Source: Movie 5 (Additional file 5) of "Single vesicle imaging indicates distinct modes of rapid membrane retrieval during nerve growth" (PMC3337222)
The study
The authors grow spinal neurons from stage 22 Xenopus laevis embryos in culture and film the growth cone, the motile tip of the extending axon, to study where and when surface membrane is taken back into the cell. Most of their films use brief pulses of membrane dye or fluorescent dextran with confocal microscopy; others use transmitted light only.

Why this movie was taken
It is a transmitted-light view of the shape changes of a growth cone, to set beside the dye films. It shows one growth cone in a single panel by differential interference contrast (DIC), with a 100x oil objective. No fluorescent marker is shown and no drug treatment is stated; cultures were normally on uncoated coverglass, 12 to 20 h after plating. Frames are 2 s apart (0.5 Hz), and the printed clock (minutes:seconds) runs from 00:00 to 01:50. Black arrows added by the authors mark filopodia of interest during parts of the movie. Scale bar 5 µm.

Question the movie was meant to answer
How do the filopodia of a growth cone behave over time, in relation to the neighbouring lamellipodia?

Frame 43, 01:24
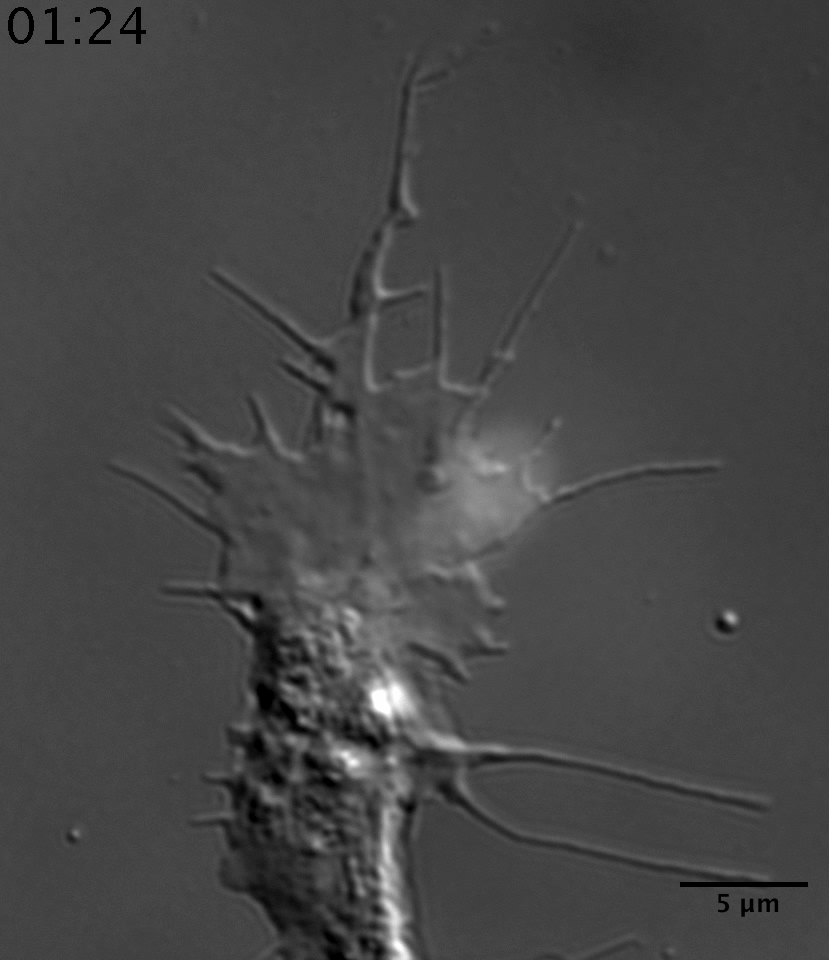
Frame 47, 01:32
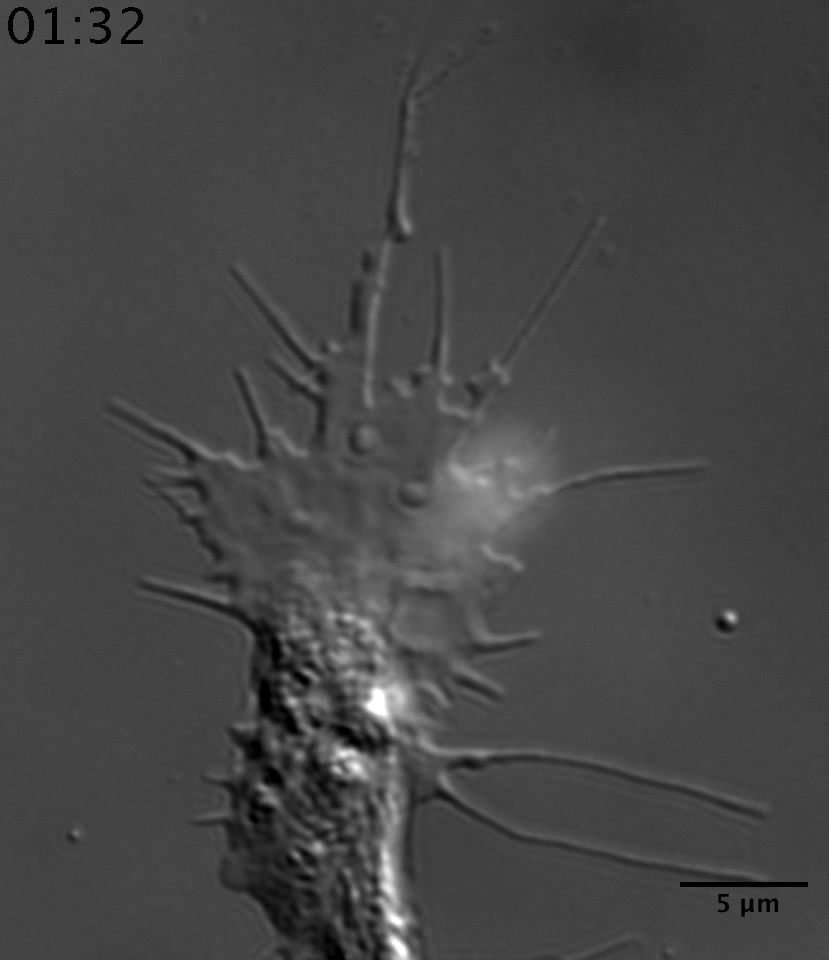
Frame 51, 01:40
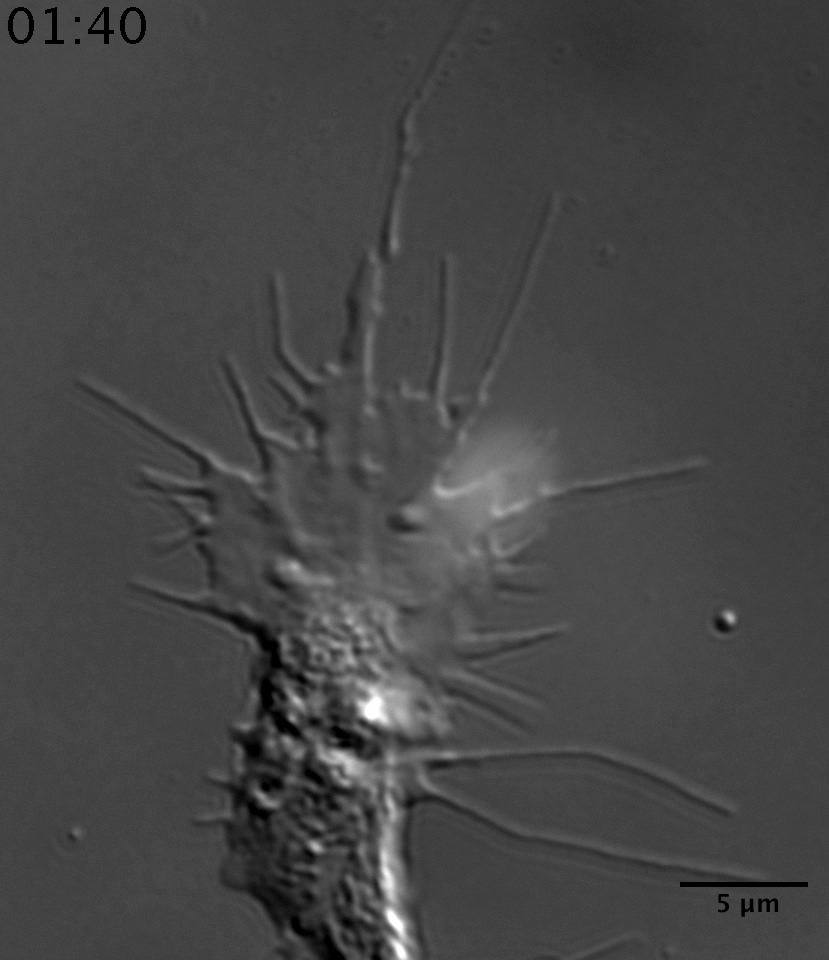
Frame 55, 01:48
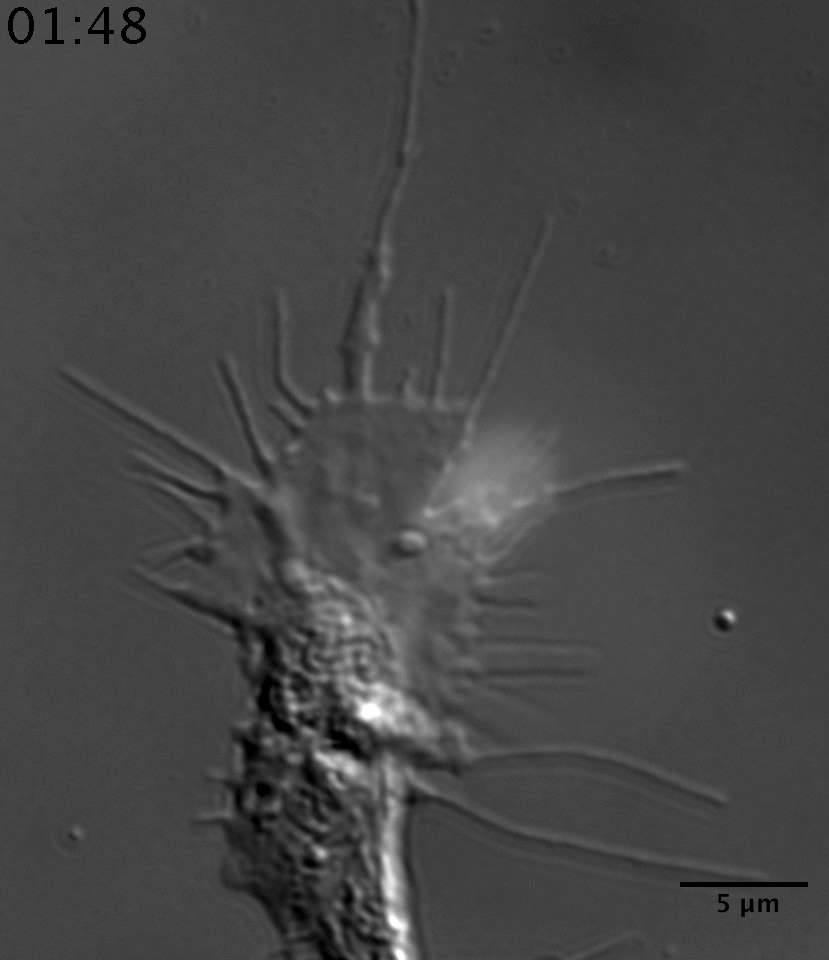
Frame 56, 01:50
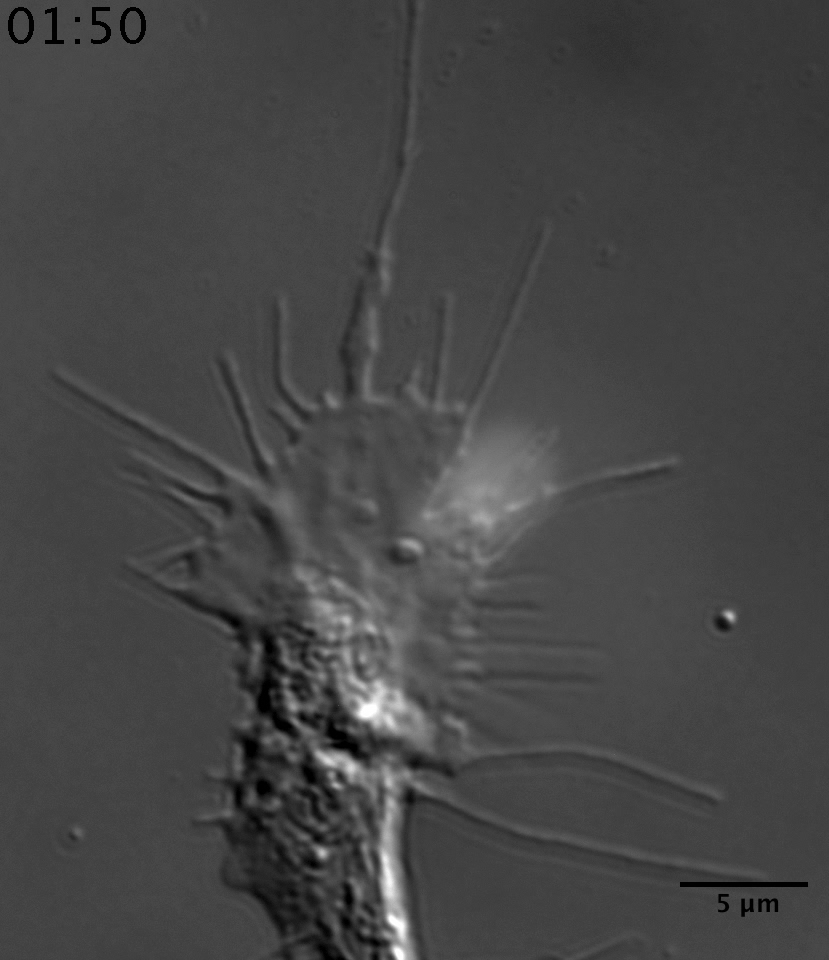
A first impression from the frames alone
A disc-like body forms near a filopodial merging site, travels about 4 µm inward and becomes compact and rounded. Seen: a rounded bump appears at 01:18 near the corner where a filopodium stopped being separate at 01:12-01:14. It sharpens to about 1 µm, moves inward at roughly 0.12-0.15 µm/s and ends as a compact, sharply outlined body. Known: large endocytic vacuoles can form from ruffles and ride actin flow inward. Inference: filopodial capture may leave slack membrane that is taken up as one large vacuole a few seconds later. One pairing could be coincidence, and DIC cannot show sealing. An ordinary fold or dome on the upper surface remains possible.

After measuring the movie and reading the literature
Small bump drifts inward in growth cone sheet
In one growth cone, two bumps up to about one micrometre wide appeared in the thin sheet and drifted inward at about the speed of the sheet itself; the proposed trigger did not come before the first bump, and when sharply seen they are shaded like thick or dense spots rather than fluid-filled vacuoles.

What cannot be tested comes first. This cell has no dye, actin marker or depth sections, so nothing here shows whether the disc is sealed, what it contains or what made it. Two discs in one cell allow no statistical test of a trigger.

The disc itself is real. A body just under 1 µm is followed from 01:12 to 01:50 over 4.4 µm, at about 0.11 µm/s, while a bead on the glass stays nearly still. Its first frames are barely above texture. A second disc appears at about 01:26-01:28 and moves 2.9 µm inward.

The proposed trigger fails in its one case. The disc is visible at 01:12, when the outer filopodia are still separate, and the merge corner is about 4.7 µm away. The disc starts at the inner root of another filopodium, as a new edge bridges it and its neighbour further out. The second starts near a closing notch. This could suggest that veil filling leaves a remnant, but in Movie 7, apparently the same cell earlier, a notch goes without an obvious disc.

The vacuole reading is weakened, not excluded. When sharp, both discs are shaded like dense beads: medians 14-52° against 49-55°. The same measure finds opposite shading in Movie 3, where round bodies read +54 to +82° and debris -129 to -145°. Against this, the angle is undetermined when the discs are faint, Movie 3 is another cell, and its bodies lie beside a strong ridge. A vacuole wrapped in thick cytoplasm could also look normal.

The motion is ordinary. Texture near disc 1 moves at 0.09 µm/s against 0.12 for the disc, with correlated steps (r = 0.48). Other sheet features travel as far: tracks of 49 and 47 px, beside 61 and 47 for the discs. Inward travel is thus no sign of a special carrier.

The paper uses this movie only for vanishing filopodia, and Figure 4B ends at 1:10. Figure 5B, from Movie 7, does not show discs. The paper reports vesicles at filopodial bases, inward tubules and reverse-shadowcast vacuoles elsewhere; kinking and severing of filopodial bases is known (PMC9068697). What remains new is a small description: two normal-polarity discs in one cell. Dextran washout with an actin marker would decide between fold, remnant and vacuole.

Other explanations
1. Fluid-filled endocytic vacuole (finder), about 0.17. For: roundness, 1 µm size; the paper's dye-labelled vacuoles are 0.5-1.25 µm. Against: bead-like polarity in the sharp frames of 2 of 2 discs. The same centred measure reads +54 to +82° for Movie 3 round bodies (2 bodies at frames 13-14, 1 position at 16, 20, 24) against debris at -129 to -145°, so it can detect reversal. Reservations: Movie 3 is another cell, its bodies lie beside a strong ridge, and thick cytoplasm round a vacuole could hide reversal.
2. Purely dorsal ruffle or dome open to the outside: contained within the best reading; DIC cannot separate it from a fold or dense remnant.
3. Ordinary sheet texture that happens to grow round and sharp, about 0.2. For: many template tracks and a similar 49 px track. Against: contrast three times the texture maximum at the end.
4. Organelle or granule entering the sheet, about 0.08. Against: disc appears near the periphery and moves inward.
5. Drift or debris artefact, about 0.02: bead stationary.
6. Trigger by the 01:12-01:14 merging, about 0.03: 1 of 1 proposed pairing fails, by order and distance.

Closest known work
Nearest opened: PMC3337222 (passages and figures). Same: this movie, filopodial loss into lamellipodia, endocytosis at filopodial bases, inward transport at actin-flow rates, round DIC vacuoles elsewhere. Left as new: only the description of two normal-polarity discs after 1:10 in one cell.
PMC9068697 (opened, passages): growth cone filopodial bases kink, wave and sever inside the veil. Same: remodelling of filopodial roots in the sheet. Differs: hippocampal, fluorescence and cryo-ET; no DIC disc in passages read.
PMC3281045 (opened, passages): retrograde actin flow, faster in the periphery. Same: transport. Differs: no disc in passages read.
PMC8355319 (abstract only): macropinosomes from colliding ruffles, other cells.
Dailey and Bridgman vacuole paper: known only as cited in PMC3337222; not found, not opened.

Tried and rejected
Merging as trigger: fails on order and distance. Arrowed filopodium as source: 2.4 µm away. Drift: rejected. Veil closure as sufficient cause: counter-example in Movie 7. Automatic disc counting: template not specific, 12 normal and 8 reversed tracks in the main movie, 2 and 3 in Movie 7, so not used as a disc count. Early dipole angles used off-centre windows; even re-centred ones fail at disc 1 frames 44-46 and disc 2 frames 45 and 56. Movie 9 polarity unresolved. First, wider flow estimate (0.063, 0.062, 0.113 µm/s) replaced by local flow. Dark spots in the main movie at frames 16-24 not tracked. Movie 12 not analysed.

